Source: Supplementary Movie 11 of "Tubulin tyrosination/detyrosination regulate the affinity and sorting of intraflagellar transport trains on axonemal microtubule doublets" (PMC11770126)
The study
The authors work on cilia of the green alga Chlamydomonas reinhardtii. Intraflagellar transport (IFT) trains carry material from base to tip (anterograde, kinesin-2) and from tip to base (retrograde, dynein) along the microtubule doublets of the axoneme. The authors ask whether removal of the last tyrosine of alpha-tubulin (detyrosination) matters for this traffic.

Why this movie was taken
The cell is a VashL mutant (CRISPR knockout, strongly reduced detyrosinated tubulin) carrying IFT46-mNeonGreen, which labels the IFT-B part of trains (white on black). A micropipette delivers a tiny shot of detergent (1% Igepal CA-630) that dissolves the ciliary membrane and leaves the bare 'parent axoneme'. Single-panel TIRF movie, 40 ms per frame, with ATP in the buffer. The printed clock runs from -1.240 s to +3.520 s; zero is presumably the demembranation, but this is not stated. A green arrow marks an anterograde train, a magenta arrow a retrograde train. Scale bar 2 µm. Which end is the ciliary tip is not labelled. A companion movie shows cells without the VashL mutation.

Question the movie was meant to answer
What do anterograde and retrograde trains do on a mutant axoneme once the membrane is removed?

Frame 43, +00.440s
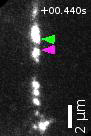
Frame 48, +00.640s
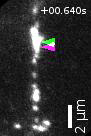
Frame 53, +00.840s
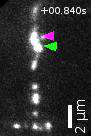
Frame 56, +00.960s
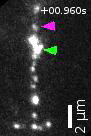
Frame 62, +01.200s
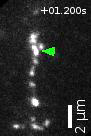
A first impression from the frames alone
Opposing trains jam, and IFT46 is pushed sideways off the axoneme line at the meeting point. Frames: the marked trains slow from +0.44 s and their signals fuse by +0.60 s. At +0.64 s a lateral bulge forms at the contact point, and by +0.96 s the mass spans more than 1 µm across, far wider than an axoneme. Other trains farther tipward keep walking, so general motor or ATP failure does not explain it. Inference: kinesin-2 and dynein pulling on trains that share or rub the same track could derail them, or buckle and splay a doublet. Trains on strictly separate tubules should not generate such sideways displacement. Saturation hides the actual contact, and flow or axoneme bending could contribute.

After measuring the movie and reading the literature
Sideways spread probably follows detergent, not train collision
In one mutant algal cilium stripped by detergent, labelled transport material does spread sideways where two marked trains meet, but the bright lump was there beforehand and a larger spread came earlier at the tip, so a collision is not needed to explain it, although one event cannot rule it out.

What cannot be tested comes first: this is one event in one VashL cell, without membrane or microtubule channels, so the cause of the sideways signal is inferred.

The first reader saw two opposing trains jam and push IFT46 sideways. The signal is real. The marked arrows slow, the signals merge at frames 46-47, and a protrusion appears on the right at frame 47. Three parts of the description change when measured.

First, the lump is not built by the meeting. A stationary, nearly saturated accumulation stands at rows 29-34 from the first frame, about 1.8 s earlier. It was already about 1.1-1.2 µm wide, from blur and clipping; the event adds 0.26-0.43 µm on one side.

Second, there is no lasting block. A train leaves tipward from frame 48, and the magenta arrow leaves baseward by frame 59. A fixed side spot remains until about frame 116.

Third, spread is not specific to the marked meeting. The tip mass spreads to 3.1 µm by frame 45, earlier and farther. At four other reliable crossings, none bulged: extents were 7-9 px against a typical 8. Four is few; the true rate could still be about half. The tip is also a turnaround, so not a clean collision-free control.

The best explanation is that detergent loosens a pre-existing accumulation, and some material sticks to the glass or to a synthetic microtubule below, as Fig. 2D draws for released trains. The signal floor beside the lump falls over frames 33-48, around the bulge, and demembranation fronts are seen in Movie 2 and Fig. S6. Against this, the protrusion coincides with the merge to about two frames, most of the lump's brightness is lost 12 or more frames later, and the tip's early floor drop is confounded by motion.

Collision therefore remains possible, and the paper infers collisions in living VashL cilia (Figs 1, S3, 6). The control movie shows no bulge at its marked crossing, but it is one dim cell without such a lump, so it fits either reading.

The paper does not describe the displacement, although Fig. 4A appears to show the same cell mirrored, and its kymograph method collapses sideways position. Searches found no report of trains derailing each other. It is best treated as a probable detergent-release effect. Scoring side spots at meetings against other positions, with tubulin and membrane channels, in many axonemes would settle it.

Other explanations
1. COLLISION DERAILS TRAINS OR SPLAYS A DOUBLET (first reader): about 12%. For: coincidence in time and place (1 of 1 marked meetings), slowing of both arrows, Fig. 1 and S3 stoppages at crossings in intact VashL cilia. Against: pre-existing lump, 0 of 4 other reliable crossings bulge, larger earlier tip spread, material fixed for over 2 s after the trains left. Not excluded.

2. RELEASED TRAINS LAND ON A SYNTHETIC MICROTUBULE UNDER THE CILIUM: about 15%. For: the assay is built for this (Fig. 2D; text); spots scatter among microtubules in Movie 3; the late signal is a fixed oblique line. Against: that channel is not shown here. It may explain the line even if demembranation starts it.

3. WHOLE-CILIUM BENDING OR FLOW: about 3%. Against: mid-axoneme stays x26-41, tip pieces lie on both sides, lateral spot does not drift; the paper says ejection does not move microtubules.

4. TRAINS ALREADY STUCK TO GLASS BEFORE THE SHOT, as the sole cause: about 5%. For: the tip edge advances y116 to 131 in f1-49 while the mass stays put; paused adhered trains are known in gliding (PMC3679542). Against: gliding not established here.

5. SATURATION OR DISPLAY ONLY: excluded for the late lateral spot (peak 150-220, unsaturated, for about 50 frames), but it inflates the '1 µm wide' claim.

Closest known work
PMC11770126 (source, opened) is nearest. Same: cell type, assay, stoppages at crossings and the collision idea. Left as new: only the sideways displacement, seen in its Fig. 4A montage but not described.

PMC3679542 (passages opened): Chlamydomonas IFT trains pause when their membrane cargo sticks to glass. Same: stationary IFT signal without collision. Differs: membrane intact, no VashL mutation, no sideways displacement.

Search-result openings only, not opened: PMC5451262 (IFT trains queue at the ciliary base), PMC11349379 (retrograde train structure), PMC12706001 (dynein-2 and the A-tubule).

Six searches returned no paper reporting trains pushed off an axoneme by collision.

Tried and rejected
- Automatic crossing count gave 24 hits, but 20 used slopes of about 1 px/frame, mostly on stalled trains; only the 4 with clear retrograde slope are kept. One rejected hit (f99, y67) is 17-18 px wide because of an off-axis spot, not a crossing bulge.
- Halo left of the axoneme as a demembranation clock: noisy, contaminated by the octagon and a later side spot.
- Independent tracking of the marked green train: impossible inside the near-saturated mass (f25-60). The magenta blob mixes with a train leaving tipward.
- Lateral spread in Movie 3: axonemes too small and dispersed to score.
- Tests that cannot be run: microtubule and membrane channels for this cell; more VashL axonemes; unsaturated original data.

